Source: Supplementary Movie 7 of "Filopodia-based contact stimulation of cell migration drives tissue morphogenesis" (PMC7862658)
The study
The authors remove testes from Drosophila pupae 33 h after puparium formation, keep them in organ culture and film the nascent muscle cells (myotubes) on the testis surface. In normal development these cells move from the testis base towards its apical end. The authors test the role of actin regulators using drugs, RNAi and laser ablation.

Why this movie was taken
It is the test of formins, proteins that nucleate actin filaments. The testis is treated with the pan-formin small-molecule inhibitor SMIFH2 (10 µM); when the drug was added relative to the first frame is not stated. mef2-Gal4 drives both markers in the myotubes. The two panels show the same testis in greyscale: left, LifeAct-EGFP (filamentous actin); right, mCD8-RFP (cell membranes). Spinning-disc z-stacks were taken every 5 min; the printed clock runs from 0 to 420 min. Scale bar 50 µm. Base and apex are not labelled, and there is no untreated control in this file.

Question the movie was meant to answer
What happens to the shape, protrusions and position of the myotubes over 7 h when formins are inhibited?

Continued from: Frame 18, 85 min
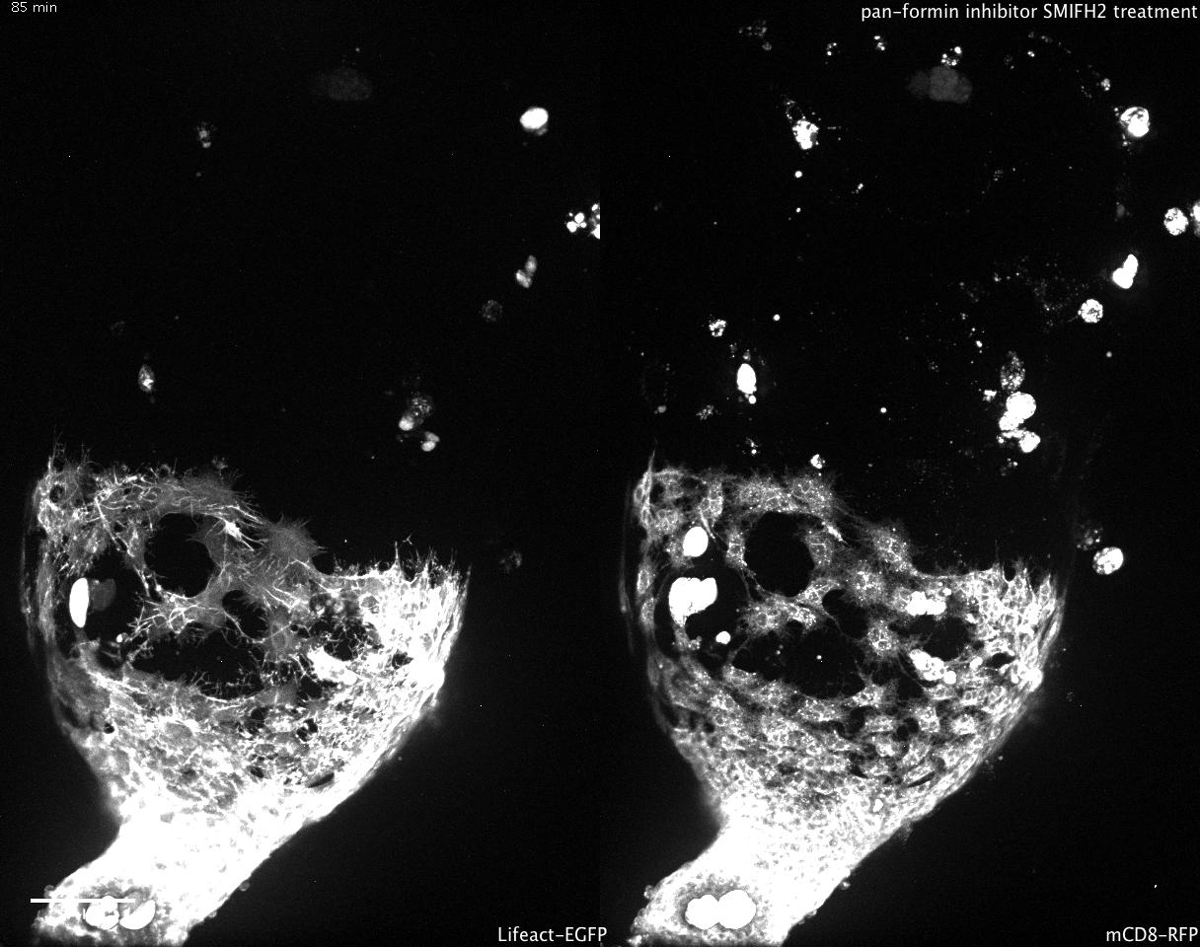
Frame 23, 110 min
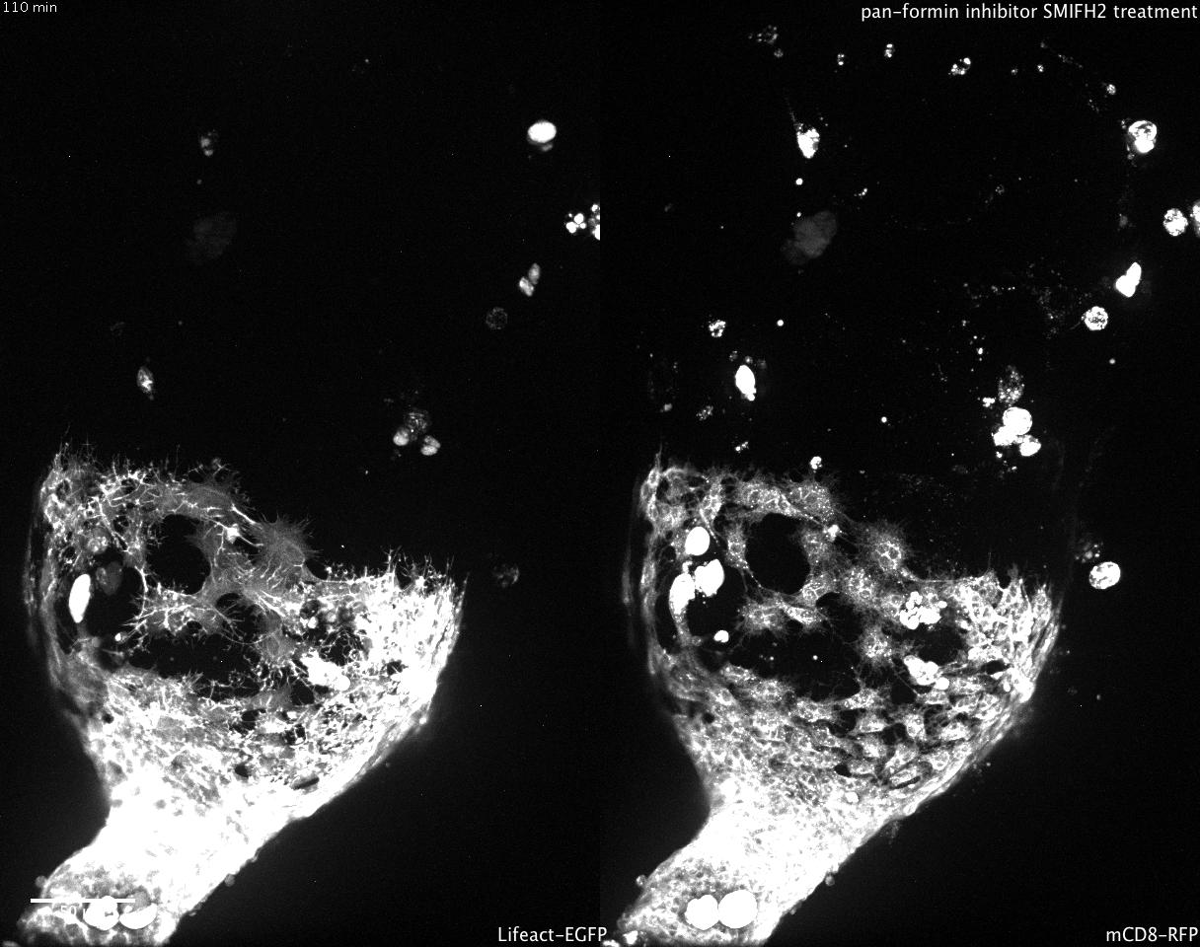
The myotubes are separating into individual star-shaped cells while the front neither advances nor retreats. The corner cell has drawn its mCD8-RFP-outlined body into a more compact dome ringed by radial spikes, and the cell on the bridge between the central gap and the larger spaces becomes similarly rounded and spiky. The change is gradual, fitting slow loss of the spread margins that joined neighbours rather than one snapping contact.

LifeAct now marks thicker, often branched processes along the strands nearest the front. Arp2/3-built networks might supply them if formin activity is low, though bundling of older filaments would look similar. The spikes radiate in all directions, so the cells have protrusions but no evident forward bias.

Toward the base, slits between cell bodies become clearer on the steep-flank side, while the most crowded region stays continuous. One bright mCD8-RFP-positive body near the bay splits further into round, bleb-like lobes. It was already compact, lobed and set in its own gap at 0 min, so it is probably a dying cell or remnant that predates the separation and says little about its cause.

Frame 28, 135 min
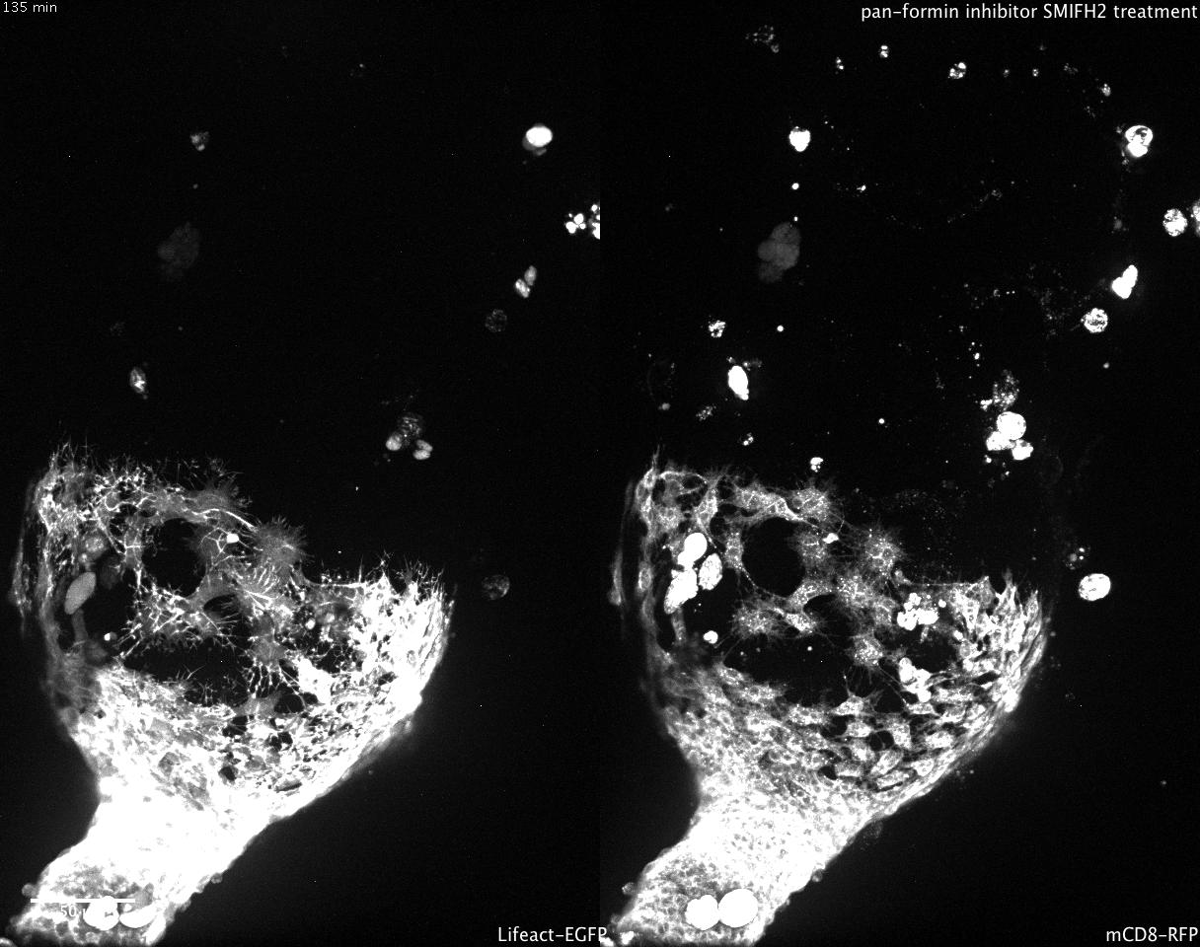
The myotubes near the front continue to separate into individual stellate cells, now held together mostly by thin processes. The tip of the upper strand, a continuous broad band at 110 min, gradually resolves into a compact mCD8-RFP-outlined body ringed by spikes, like the corner cell beside it, while the strand behind it thins. Cells around the central gap round up similarly, with fine membrane tethers still crossing the spaces. Such tethers probably remain where adhesions outlast the withdrawal of broad cell margins.

Separation also extends toward the base on the steep-flank side, where slits widen around distinct, elongated bodies; the most crowded cells stay continuous. LifeAct shows long branched processes in the openings and parallel bundles across the bridge cell, so actin assembly continues without restoring broad contacts. Allowing for sideways drift, the front gains no ground. Protrusion is thus uncoupled from collective advance, although without a control SMIFH2 cannot be singled out as the cause.

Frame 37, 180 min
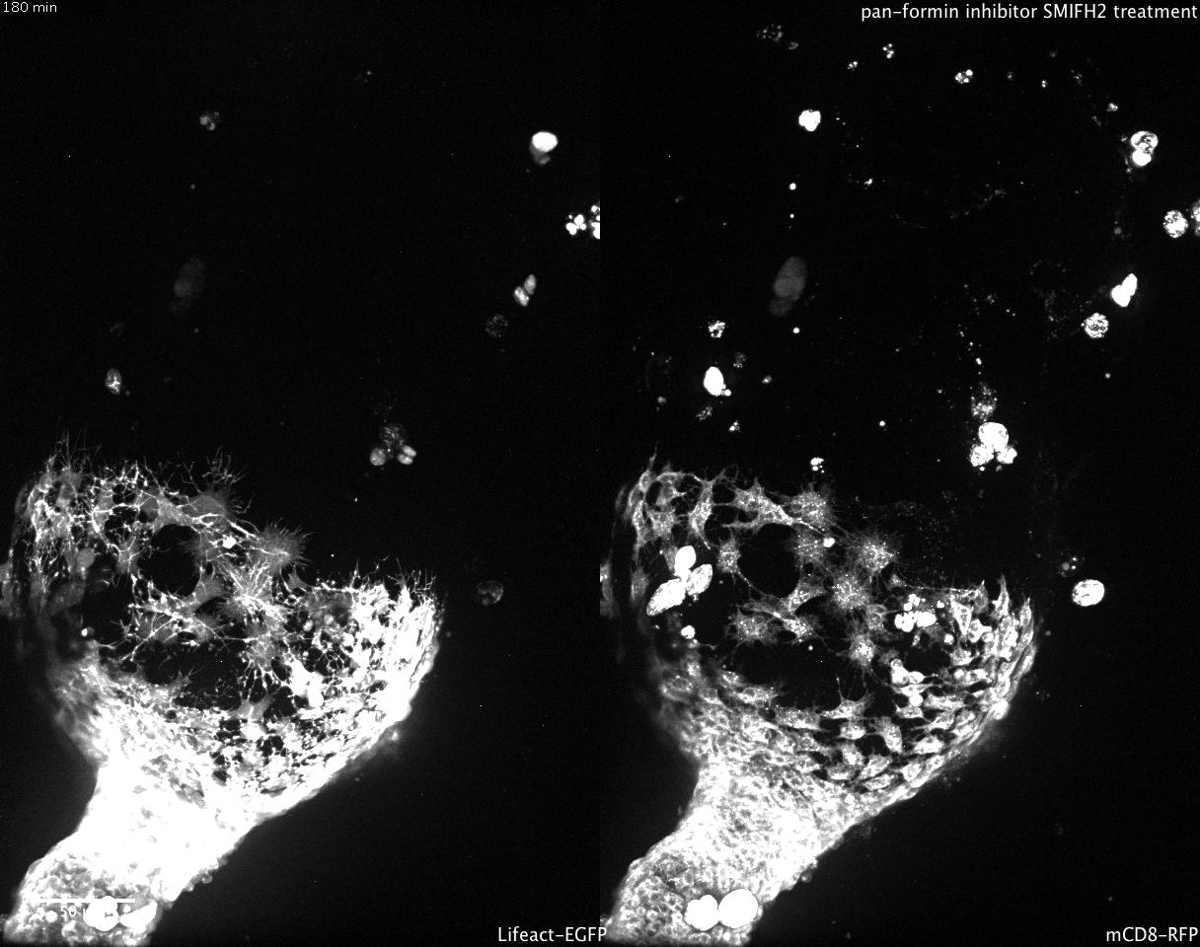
Separation now spreads from the stretched cells into the more crowded part of the myotube sheet, again without advance. Along the steep flank and the basal side of the largest gap, mCD8-RFP shows slits widening gradually around compact or elongated bodies, and LifeAct's nearly solid layer there becomes an open mesh. Crowding therefore delays loss of contact rather than preventing it; only the cells closest to the narrow base remain clearly continuous.

The stellate cells nearer the front largely keep their places while their broad connections thin. A fine curved membrane tether still borders the large round gap, and a thin, nearly straight margin still spans the bay beside the steep flank while spaces open behind it. These links probably preserve some tension and adhesion, which would explain why the cells separate without dispersing.

Branched LifeAct-positive processes and long frontal spikes persist, so filament assembly has not stopped. Failure to maintain broad cell-cell contacts remains the better description, whether from weakened adhesion or excess contraction.

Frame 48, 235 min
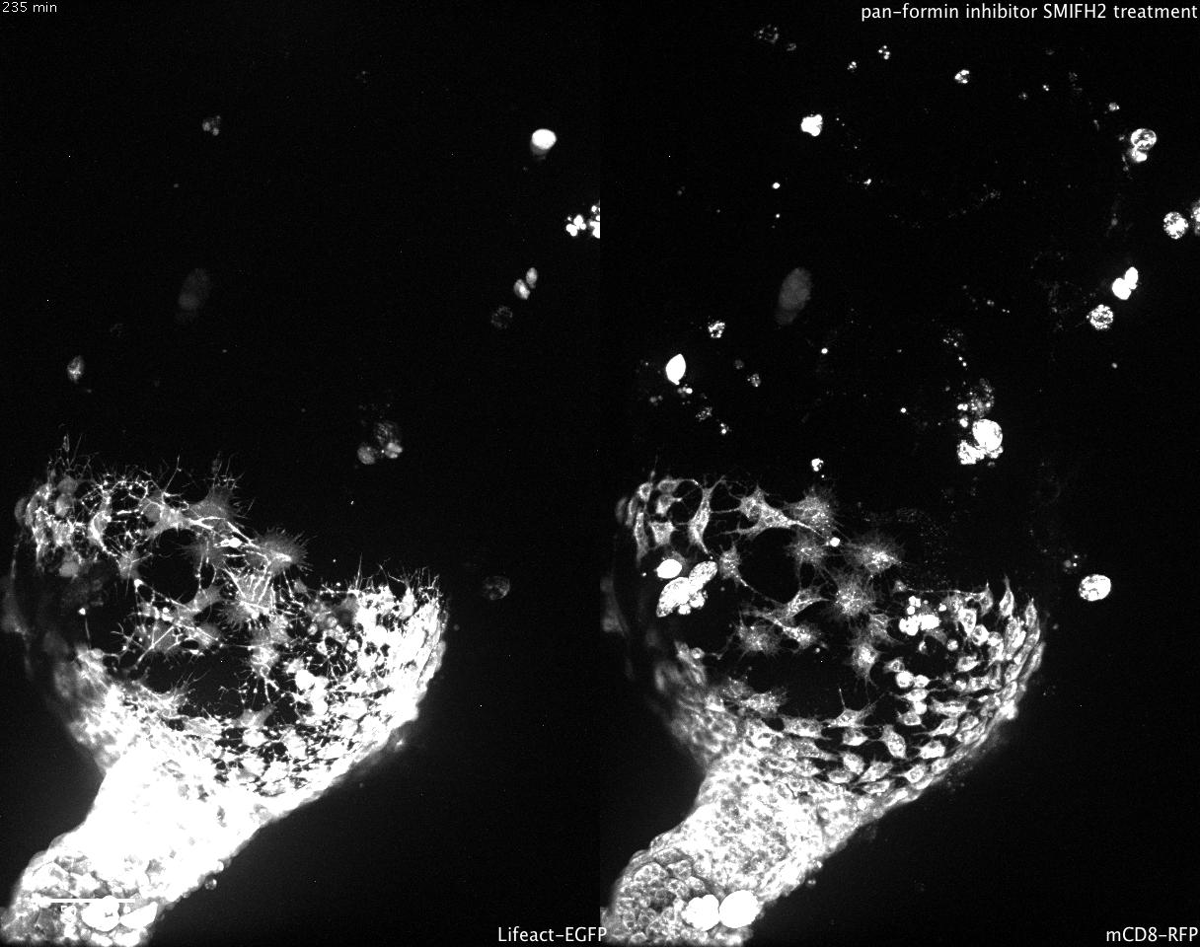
The myotubes keep losing broad contacts at a slow, steady pace, but they do not scatter. On the steep flank, mCD8-RFP now outlines compact, teardrop- or spindle-shaped bodies with clear dark spaces between them, and LifeAct's mesh there breaks up further into separate cells. Similar spaces open at the basal rim of the largest gap, while the narrow base remains continuous.

The last long links weaken too: the membrane tether around the large round gap and the thin margin spanning the bay become fainter and more beaded. Thinning tethers probably carry little load, so I would now give them less credit for holding the cells in place, as my 180 min note suggested. The stellate cells barely shift as these links fade, which points instead to persisting substrate adhesion.

Their radial spikes also persist, with free space on nearly every side, yet none crosses it. Perhaps loss of contact removes a directional cue, or the body cannot follow the protrusions.

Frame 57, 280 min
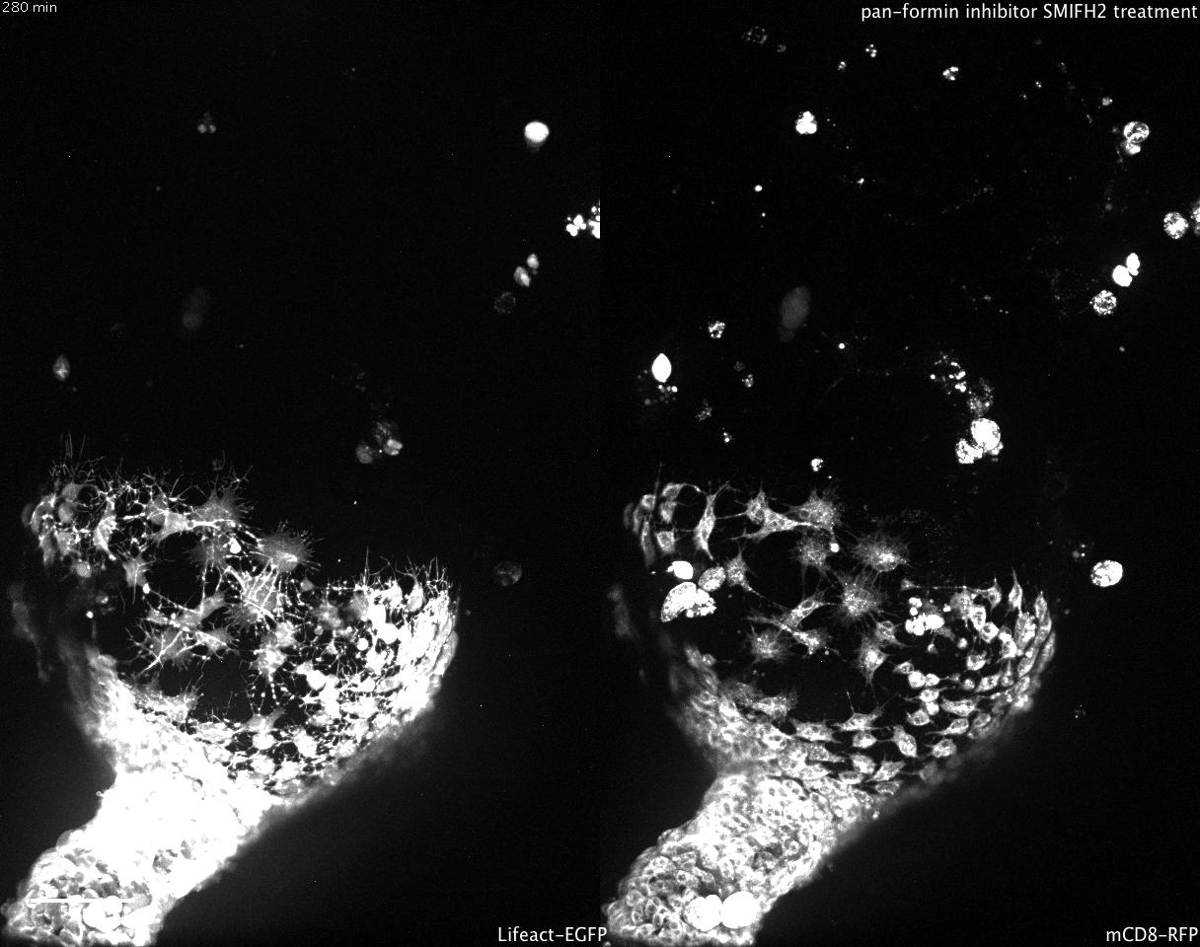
The myotube sheet is still coming apart into single cells, but the process is now slow. On the steep flank and the basal rim of the largest gap, mCD8-RFP shows compact bodies with slightly wider spaces between them. Rounded cell outlines also become more distinct on the narrow stalk beyond the base, probably the seminal vesicle. Much of that is the mCD8-RFP signal fading out of saturation, and the cells there still lie packed, so loosening is at most beginning, where one dark space opens around a few cells. The flank's slight outward movement is matched by nearby debris, so the cells have not advanced.

The stellate cells keep their places. The bridge cell's membrane looks more evenly radial, while LifeAct shows straight bundles through its body and spikes around it. Actin filaments thus remain organised in cells that go nowhere, which fits a symmetric, unpolarised state, perhaps because contact cues are lost.

The beaded margin across the bay and the tether at the round gap are still there, so the fading I noted at 235 min has not led to breakage; these links are long-lived, though their load is unknown.

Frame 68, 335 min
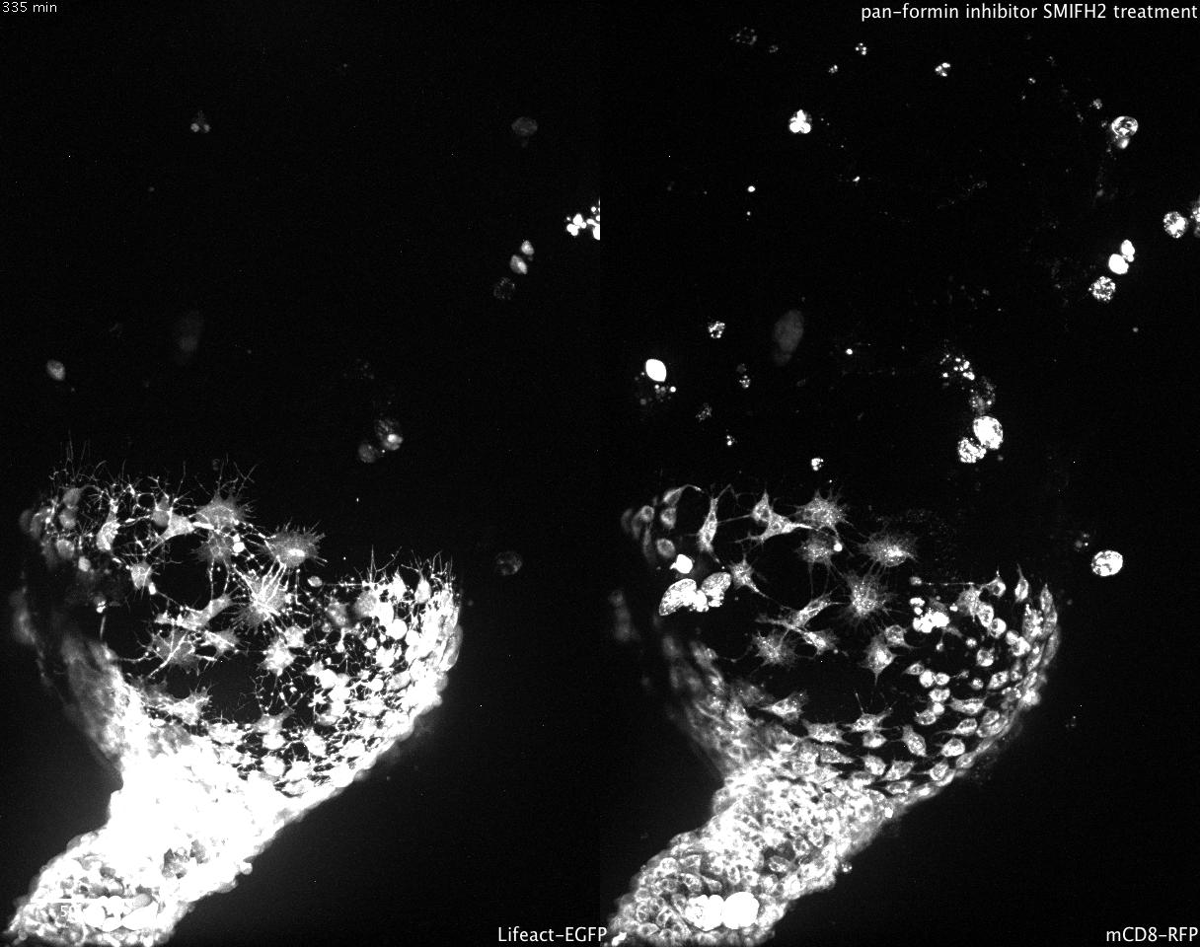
The myotubes are settling into a long-lived, separated state: contacts keep loosening slowly, but no cell crosses the free testis surface. On the steep flank, mCD8-RFP outlines rounder, more isolated bodies, and LifeAct's mesh between them opens into beaded strands. The flank's small shift toward the front is matched by nearby debris, so it is not advance.

The shoulder above the narrow base on the opposite side does not clearly take part. Its outer cells dim and blur in both markers as that surface turns out of focus, and LifeAct still shows a hazy, continuous layer there, so I cannot say that its contacts are loosening. On the stalk a dark space around a few cells widens, while most remain packed.

The corner and bridge cells stay radial and spiky, with LifeAct-positive bundles in their bodies. The beaded link across the bay still holds, although the small cell fragment anchoring it near the corner cell has rounded into a ball. Actin networks and anchorage therefore persist without producing polarity. Probably adhesion and tension are balanced around each cell, with only thin contacts left to bias movement; SMIFH2's off-target myosin inhibition could also limit body translocation.

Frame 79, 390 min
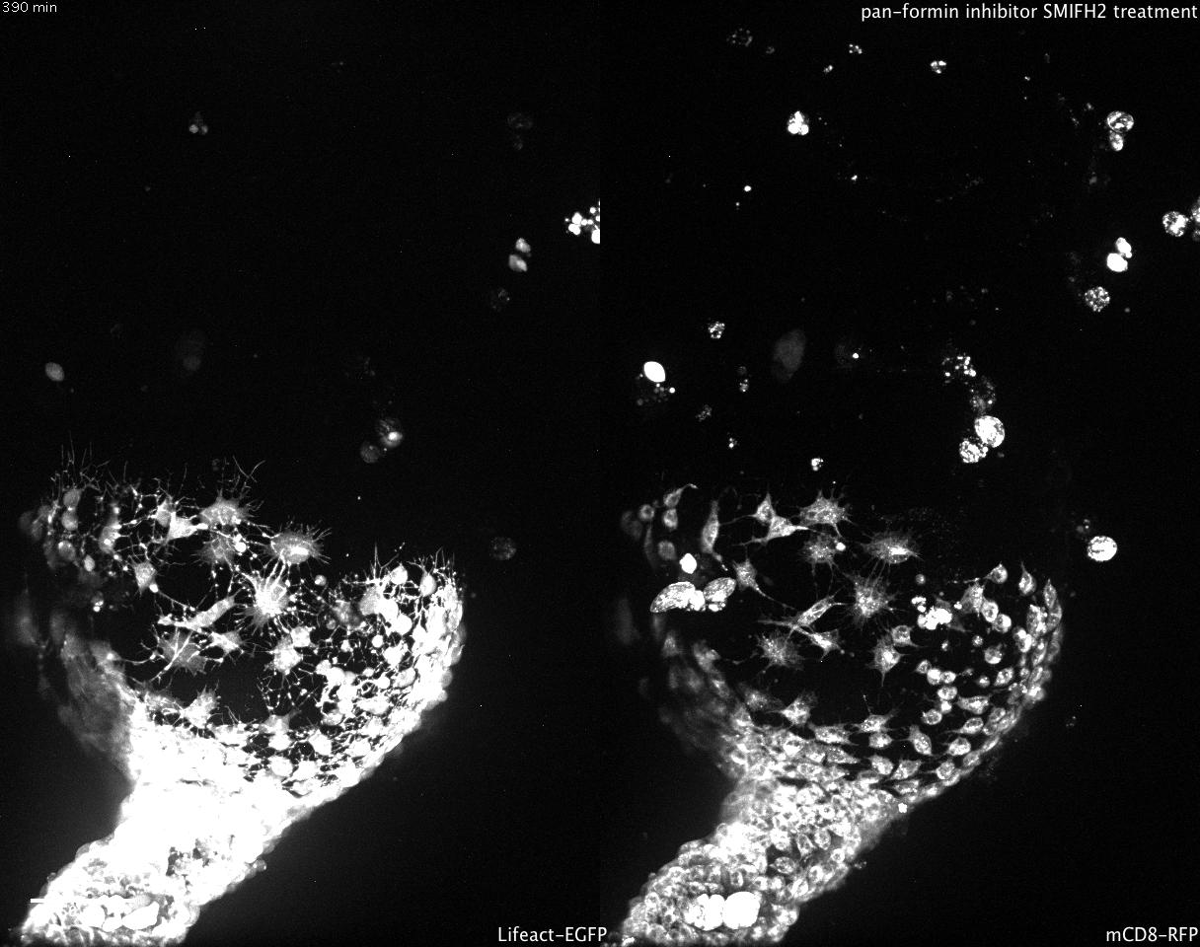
The myotubes stay separated and immobile, and one of the last long links between them gives way. The beaded strand across the bay is intact at 335 min, loses LifeAct next to its rounded anchor near the corner cell at about 345 min, and by 390 min only a stub remains on the flank side in both markers. The corner cell and the flank barely move as it goes, so by then the link was not what held them in place.

On the narrow stalk, mCD8-RFP outlines a few rounded or spindle-shaped bodies with dark spaces beside them, so contacts may be loosening locally, but most cells there remain packed. Their outlines sharpen partly because the membrane signal has faded below saturation, and LifeAct is too bright there to settle the matter. The shoulder opposite the steep flank goes further out of focus while LifeAct still shows a continuous layer, so separation is not established there. Dense packing, or a different surface on the stalk, may be protecting these cells.

The separated cells nearer the front stay spiky, and the bridge cell's LifeAct bundles look shorter and more compact, suggesting local filament rearrangement or contraction. Persistent spikes and anchorage argue against general collapse; slow decline in culture could still contribute to the separation.

